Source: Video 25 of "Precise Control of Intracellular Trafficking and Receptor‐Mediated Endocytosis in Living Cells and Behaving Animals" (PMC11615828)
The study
The authors build a tool in which two protein domains, FRB and FKBP, bind each other when rapamycin is added. One domain is placed on a cytoskeletal track and the other on a chosen vesicle, and vesicle motility is followed in living cells and animals.

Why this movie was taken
It applies the tool to synaptic vesicles in neurons. The cells are primary cortical neurons from embryonic day 18-19 rats, with both constructs delivered by AAV. Top left (shown blue/cyan): EMTB-CFP-FRB, which labels microtubules. Bottom left (green): mNeon-FKBP-VAMP2, which labels synaptic vesicles. White boxes #1 to #3 mark three regions; the panels at right (ROI#1 to #3) show vesicle trajectories there, apparently coloured by mean speed (no colour key is visible). Rapamycin is used at 100 nM; when it is added is not marked in the frames available. The printed clock runs from 0 to 600 s over 61 frames, so about 10 s per frame. The scale bar is probably 10 µm, as in the matching figure.

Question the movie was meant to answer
Does rapamycin change how VAMP2-labelled vesicles move in these neurons, and if so, when and where?

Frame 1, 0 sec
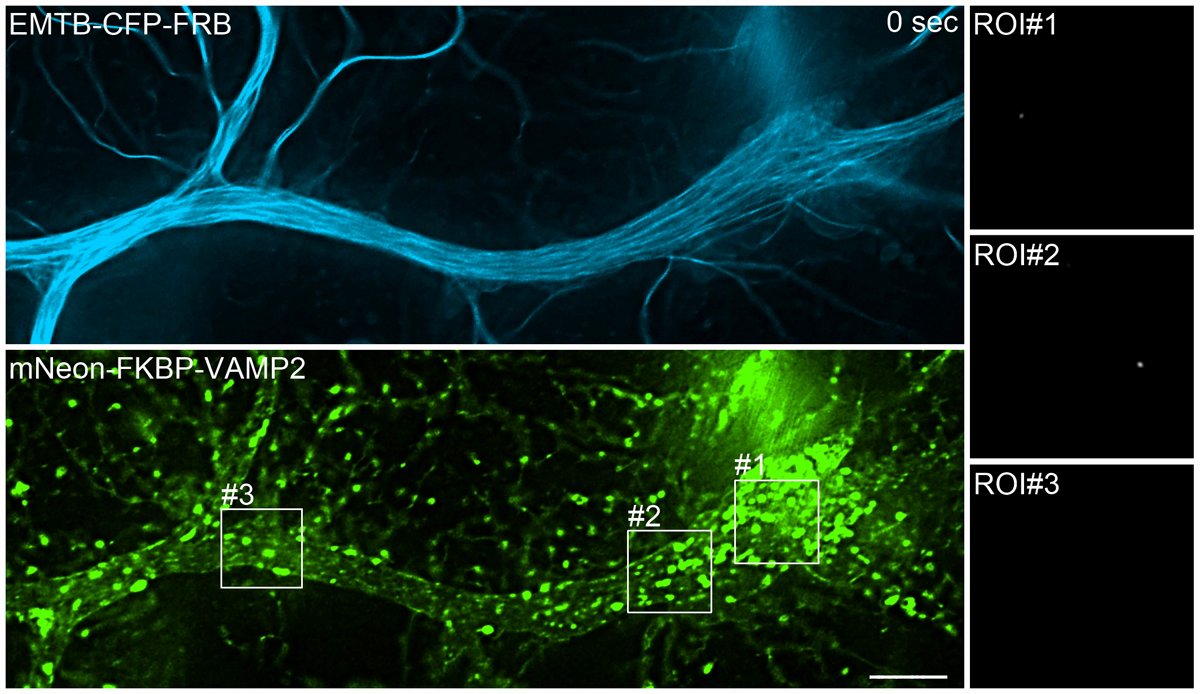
This cortical neuron sends a thick process away from what is probably its cell body, the hazy, out-of-focus mass beside region 1. EMTB binds along microtubules and shows them running as parallel bundles through the process and splaying into its branches. These are the tracks on which kinesins and dynein normally haul membrane cargo, including carriers bearing VAMP2, the v-SNARE that helps synaptic vesicles fuse. VAMP2 sits in many discrete puncta, large and crowded at region 1, still dense at region 2 and sparser at region 3 farther along. The brightest puncta look too large to be single synaptic vesicles, so they are probably clusters or endosomal and secretory carriers, perhaps enlarged by overexpression. Puncta outside the process probably lie in thin neighbouring neurites.

Rapamycin should couple FKBP on these carriers to FRB on the microtubules. EMTB is not itself a motor, so the bond could act as a brake; whether it does is the test.

One frame cannot reveal motion. The trajectory panels hold only a faint spot each in regions 1 and 2 and none in region 3, because tracks have yet to accumulate, so they do not show that vesicles are still. Microtubules and carriers appear intact, but whether rapamycin is already present is unknown.

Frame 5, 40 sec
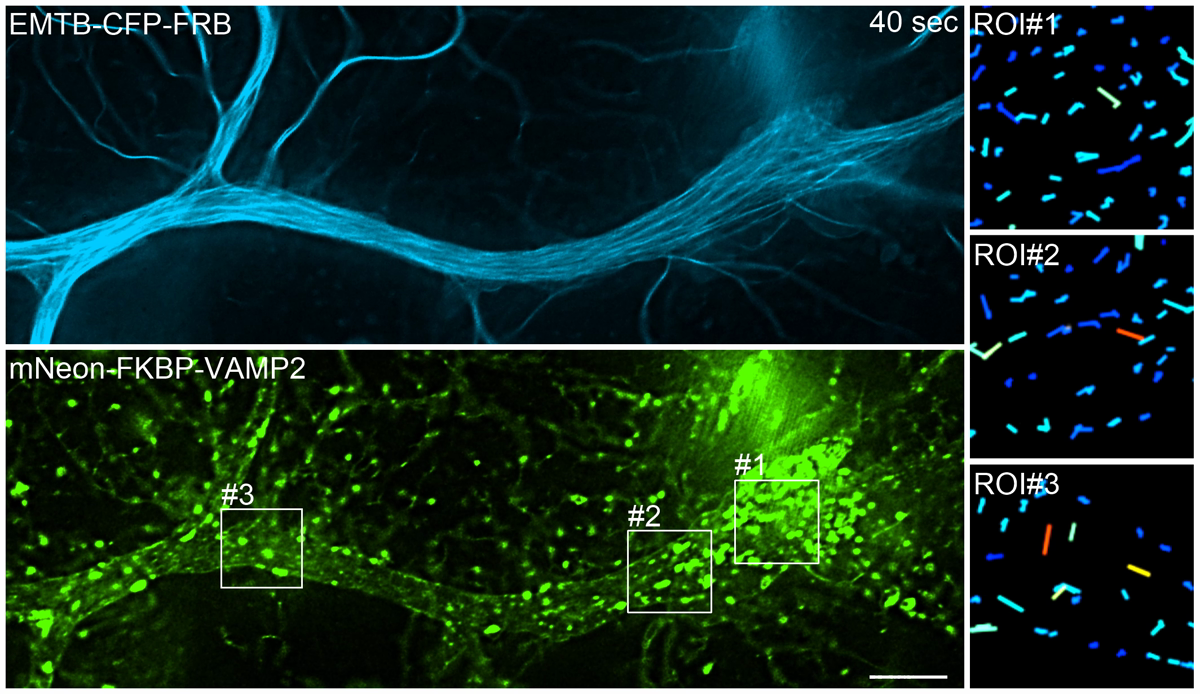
VAMP2 carriers are mobile in all three regions, but most only shuffle locally: their 40-second paths are short, often kinked or doubled back, as expected for carriers that pause, jostle or switch between opposing motors. A few take longer, straighter steps of roughly 1 µm in 10 s in regions 2 and 3, and one in region 1 advances about 2 µm in total. Several paths in region 2 follow the process axis, consistent with motor transport along the bundle, whereas a near-crosswise step in region 3 could be a carrier entering the nearby branch or a tracking mismatch.

The EMTB-labelled bundles stay in place, so the carriers move relative to their tracks. Fast axonal cargo typically runs near 1 µm/s and could escape linking at this frame interval. Paths accumulate, so their rising number is not acceleration. Nothing yet shows a rapamycin brake; this may be baseline motility.

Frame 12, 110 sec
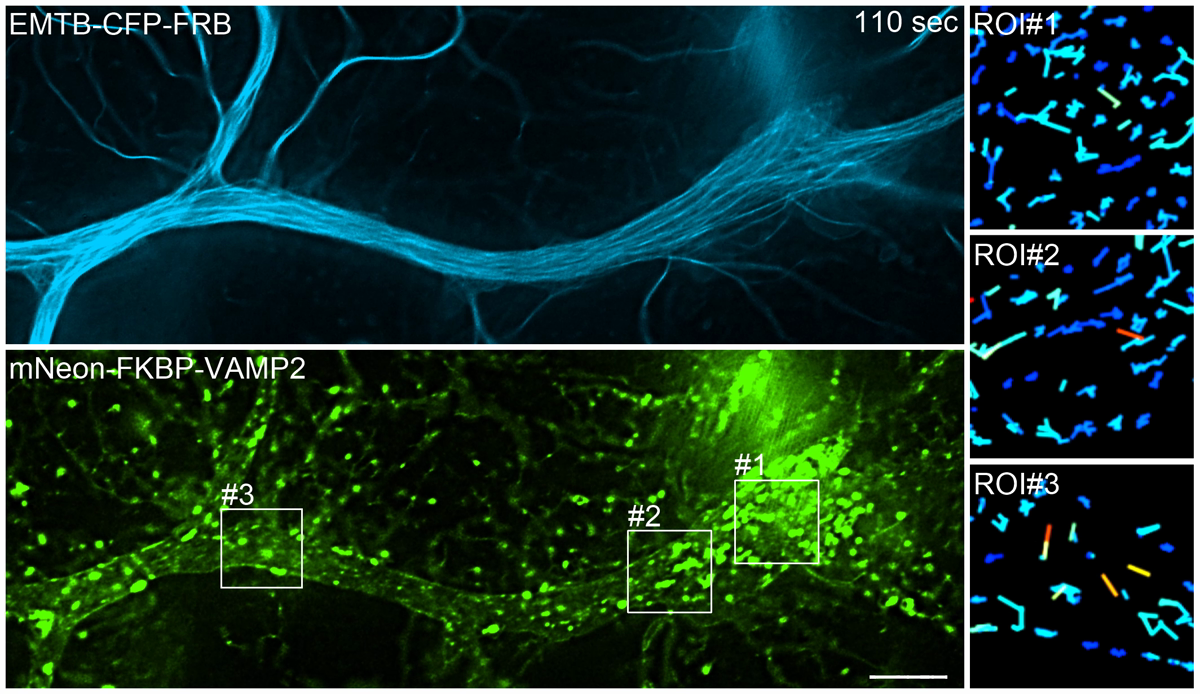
VAMP2 carriers continue their stop-and-go movement, and the population still stays largely local: a typical carrier shifts only about 0.15 µm in 10 seconds, and roughly one in ten jumps more than half a micrometre. In all three regions most paths have gained only short, kinked additions over these 70 seconds, as expected if carriers are crowded, loosely anchored or pulled by opposing motors. A minority make longer runs, mostly added by 80 seconds: one in region 2 extends along the process axis toward region 1, and another in region 1 moves a couple of micrometres. Region 3 gains another fast step and several bent paths, one folding back on itself, so carriers there can also change direction.

From 80 to 110 seconds, the panels of regions 1 and 2 fill more slowly, but the puncta themselves keep shifting about as far as before. Paths retraced over ground already covered add little, so this is not a lull in transport. The microtubule bundles and VAMP2 distribution remain essentially unchanged, so neither track loss nor wholesale carrier redistribution is evident.

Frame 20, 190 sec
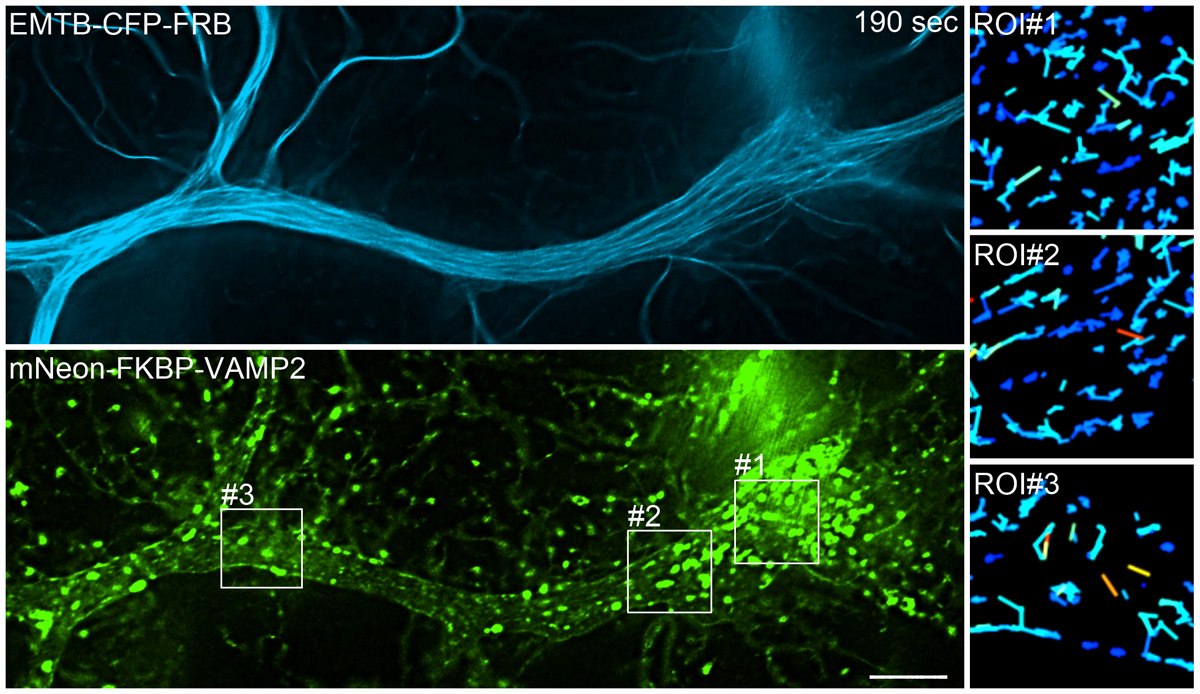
VAMP2 carriers remain mobile in all three regions but are settling slowly. A typical 10-second shift in region 1 has eased from about 0.15–0.2 µm in the first minute to about 0.1 µm, with a smaller decline in regions 2 and 3. The decline has no sharp onset, so gradual settling, light exposure or cooling fits better than a sudden rapamycin brake.

Regions 1 and 2 keep gaining paths throughout. Most are short and kinked, but one carrier in region 1 steps roughly 1.5 µm near 190 seconds, and region 2 gains or extends several paths parallel to the process. In region 3, path segments along the process margin now form a line of about 4 µm, as expected for cargo following a peripheral bundle, although several carriers could have contributed. The earlier fast crosswise path there is now largely overlain by slower tracks, so later carriers probably moved through the same spot; it need not mean that the first carrier slowed.

No comparably fast new path appears, but such runs were always rare. The EMTB-labelled bundles are stable and VAMP2 does not gather along them, so nothing yet requires rapamycin tethering.

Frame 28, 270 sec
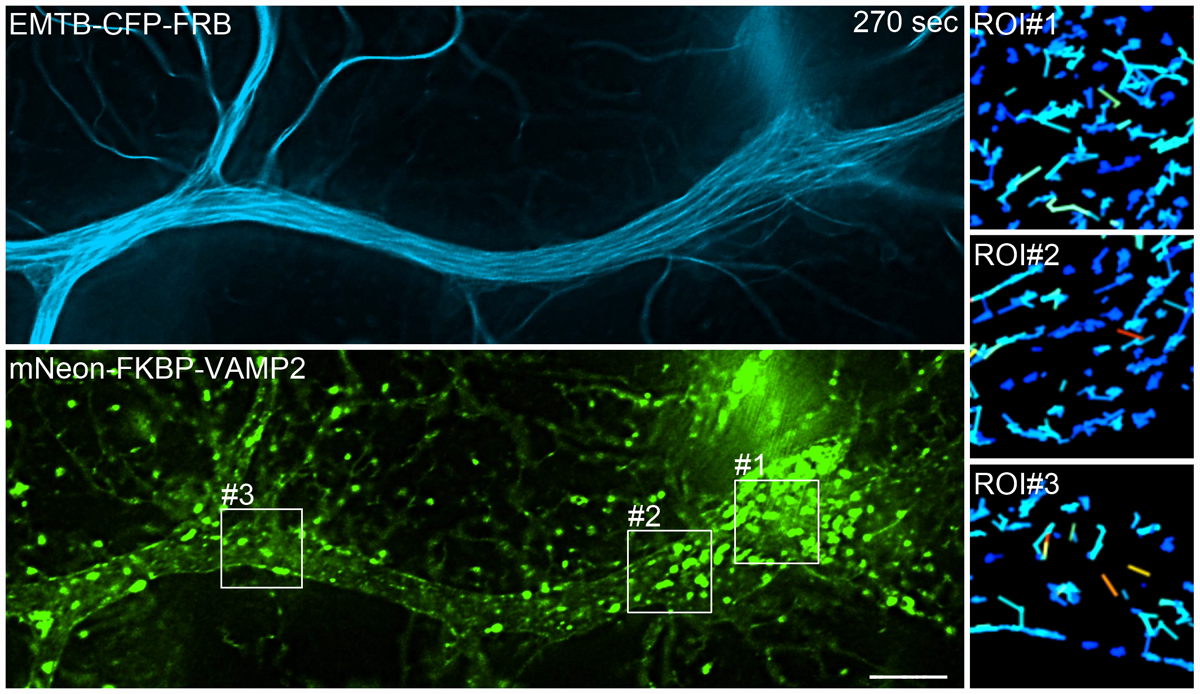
VAMP2 carriers keep their stop-and-go behaviour while the slow decline continues, now to about 0.1 µm per 10 seconds in every region. In region 1, one carrier makes a bent run of roughly 2–3 µm between about 200 and 230 seconds, changing direction partway. Nearby, other paths knot together, as expected where crowded carriers shuttle over crossing microtubules near the probable cell body. Region 3 fills in a compact tangle, and its line along the process margin becomes more continuous. VAMP2 itself forms a thin thread along that margin, so the line may follow a peripheral bundle, the edge membrane or an adjacent neurite. Region 2 gains only short additions, yet its puncta shift about as far as those in region 1, so it is no quieter.

From 240 to 270 seconds movement continues: regions 1 and 3 add path at least as fast as in the preceding half minute, and carriers in all three regions still shift above their eventual tracking jitter would require to call them stationary. The EMTB-labelled bundles remain intact and VAMP2 does not gather along them, so there is no sign of tethering.

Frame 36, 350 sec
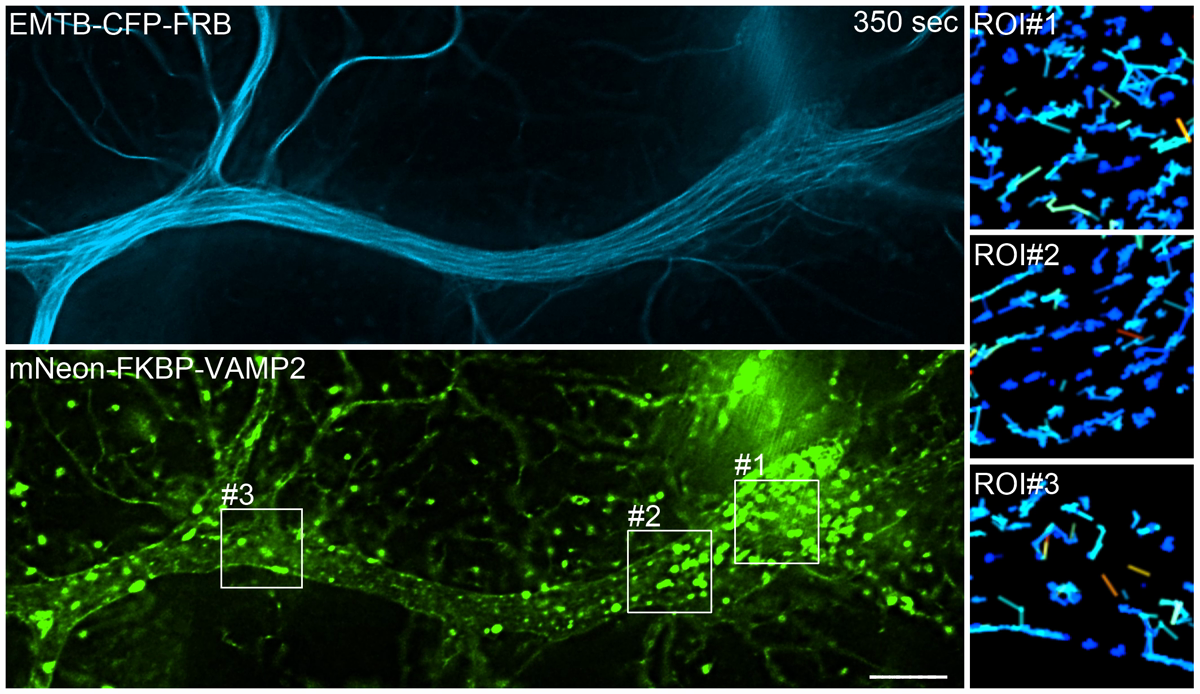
Rapamycin enters the experiment at 300 seconds, as the movie now marks, so everything before was baseline, including the gradual slowing. Within the next 50 seconds the system changes in three ways that fit FKBP joining FRB.

First, VAMP2 begins to line up with the microtubules, most clearly in the thin branches that join the process beside region 3, where its spatial correlation with EMTB rises from about 0.2 to 0.4. Second, EMTB-CFP dims by about 15%, as much as tethering would cause if bound mNeon quenched CFP by energy transfer; it had barely faded before, and mNeon stays steady. In the authors' COS7 cells, CFP dims similarly as the two domains bind. Third, carriers slow: after 20 seconds of continued movement, briefly livelier in region 3, the typical 10-second shift halves to about 0.05 µm by 350 seconds in all three regions.

A fast step of about 1 µm at the edge of region 1 by 320 seconds and a quick short path in region 3 belong to that early period. Elsewhere, rapamycin reroutes FKBP-tagged proteins to FRB sites within seconds (PMC2845799), so this delay is plausible. The bundles stay intact.

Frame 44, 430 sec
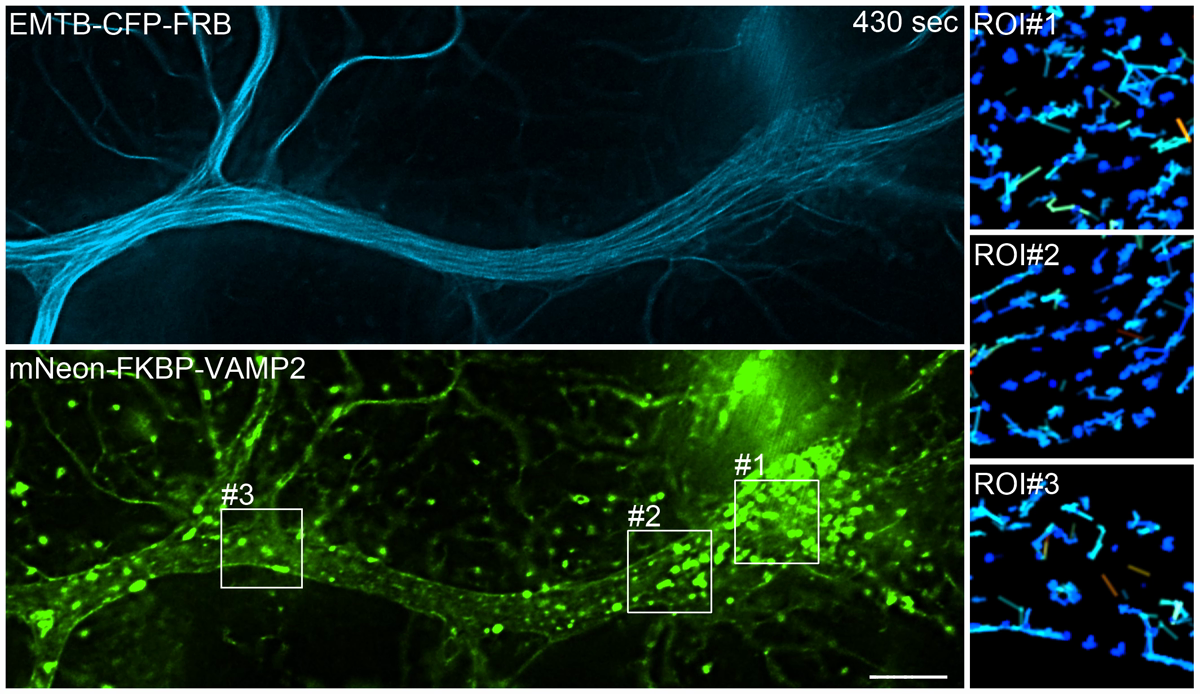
VAMP2 carriers are now nearly immobile in all three regions. A typical 10-second shift is about 0.04–0.05 µm, close to tracking jitter, and only about one carrier in a hundred appears to jump half a micrometre, against roughly one in twenty just before rapamycin. Region 2, as mobile as the others at baseline, stops just as clearly. A few short additions in regions 1 and 3 by about 370 seconds are the last obvious new paths.

Meanwhile VAMP2 keeps collecting on the microtubules. It now outlines the thin branches beside region 3 as continuous lines, brighter by about 40% than before rapamycin, while the space beside them darkens. This suggests that small carriers or dispersed VAMP2, too faint to track, are being captured, while the large puncta stop where they are. EMTB-CFP levels off after its drop, as expected once FKBP–FRB binding approaches saturation.

The drop to stillness is much steeper than the slow baseline decline, and its timing matches the recruitment. Many bonds per carrier would probably hold it against its motors. The bundles remain intact, so lost tracks do not explain the arrest; fading of older paths is a display effect.

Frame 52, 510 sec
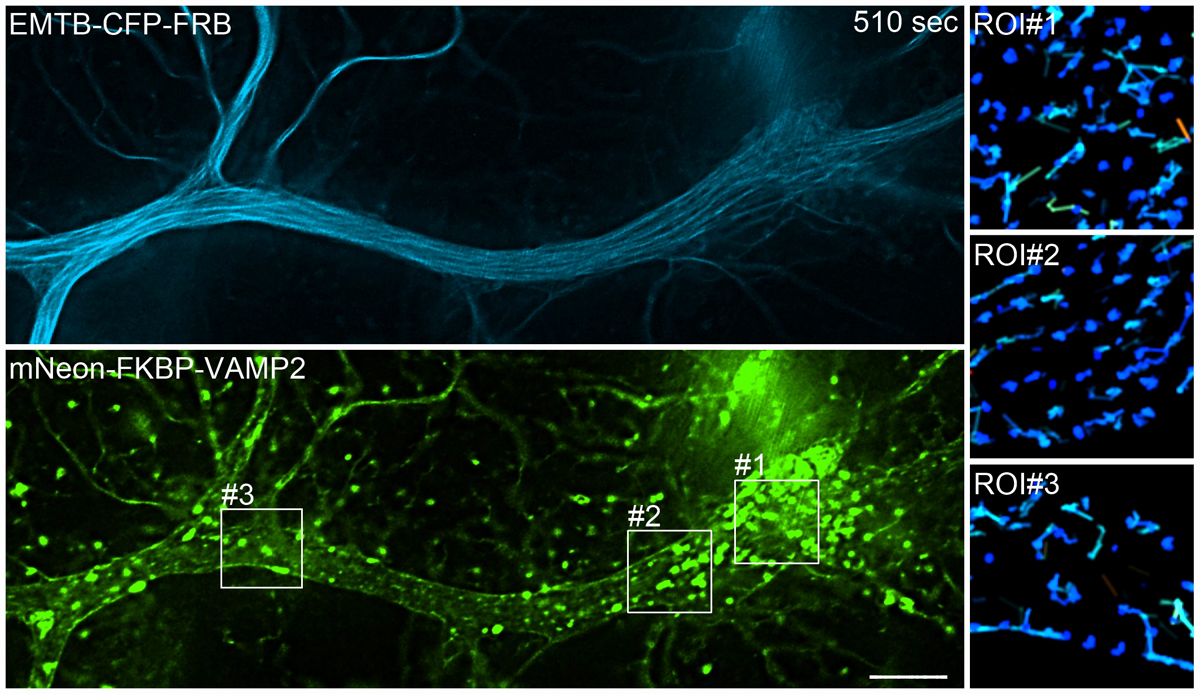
VAMP2 carriers remain nearly arrested in all three regions, now for more than two and a half minutes. No clear new long run appears, and typical shifts stay near tracking jitter. As older paths fade, nothing comparable replaces them, leaving many compact stubs, especially in regions 1 and 2, as expected from carriers jittering in place or from localisation noise. The evidence for arrest is the lack of replacement and the fixed puncta, not the fading itself. The marginal line in region 3 is probably left over from earlier transport.

VAMP2 stays aligned with the EMTB-labelled microtubules and its overlap with them still creeps upward, so the tether is holding and slowly capturing more. That strengthens the case for a brake: FKBP on each carrier, bound to FRB on EMTB, probably resists the motors through many bonds. The microtubule bundles stay intact. EMTB detail flickers between sharper and softer from about 430 seconds, but carrier movement does not change with it, so focus does not explain arrest. No untreated neuron is shown here; light damage alone, however, would not readily draw VAMP2 onto microtubules.

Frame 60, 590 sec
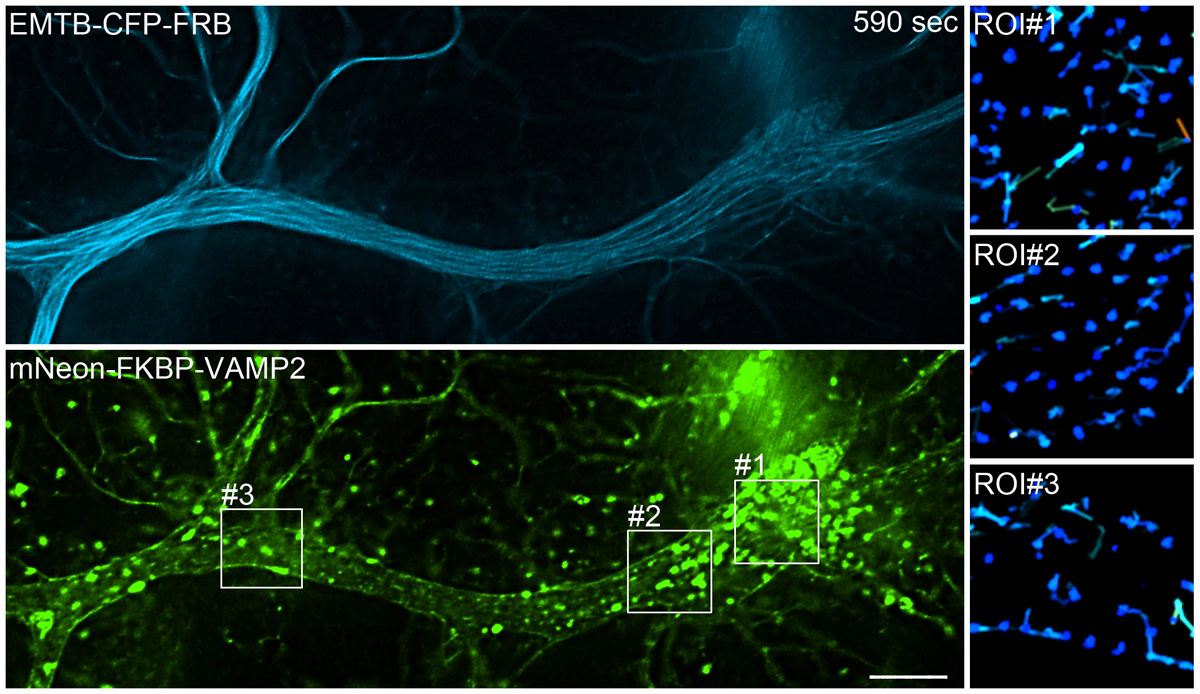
VAMP2 carriers stay almost arrested to the end of this interval, extending the quiet to about four minutes. No clear new long run appears in any region. Tracks in regions 1 and 2 shrink further towards compact stubs as older ones drop out, and the marginal line in region 3 thins and partly breaks into separate spots, supporting the idea that it was left over from earlier transport. One short path in region 1 becomes distinct by about 530 seconds, but it overlies an existing track and no punctum there makes a comparable move.

The individual VAMP2 puncta and EMTB bundles hold their places, and VAMP2 continues to outline the microtubules of the thin branches, as expected if FKBP–FRB bonds pin carriers and smaller VAMP2 pools to intact tracks. There is no sign of release or renewed transport, so the bond appears stable on this time scale. The before-and-after contrast favours a rapamycin brake in all three regions, region 2 included. A vehicle or FRB-free neuron would still be needed to measure how much of the slowing came from the gradual baseline decline.

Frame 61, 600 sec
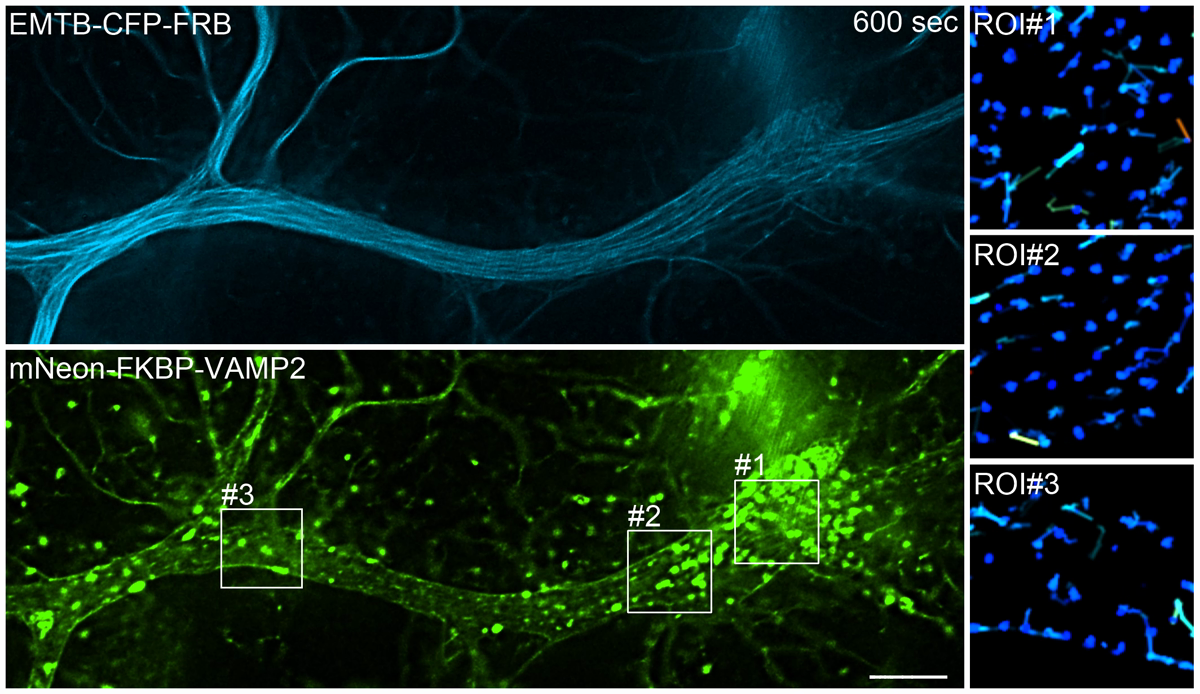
VAMP2 carriers remain arrested in the last 10 seconds. Region 2's trajectory panel gains a fast step of roughly 1.2 µm, starting where a new track had just appeared at 590 seconds, and a shorter bright step along the process axis. The puncta beneath the fast step do not move: those near both its ends keep their places, and the local VAMP2 image changes no more than in the preceding quiet frames. It is therefore most likely a tracking link between a faint spot and its neighbour, not a carrier escaping its tether. No punctum in region 2 makes a step of that size, so the shorter one gives no firm evidence of transport either. Rare, faint or very fast carriers could still be missed at one image every 10 seconds.

Regions 1 and 3 are also still, VAMP2 continues to outline the microtubule-containing branches, and the EMTB bundles remain intact. The movie ends with nearly complete arrest of the visible carriers and lasting VAMP2 recruitment, both established within about a minute of rapamycin, which favours FKBP–FRB tethering to microtubules.

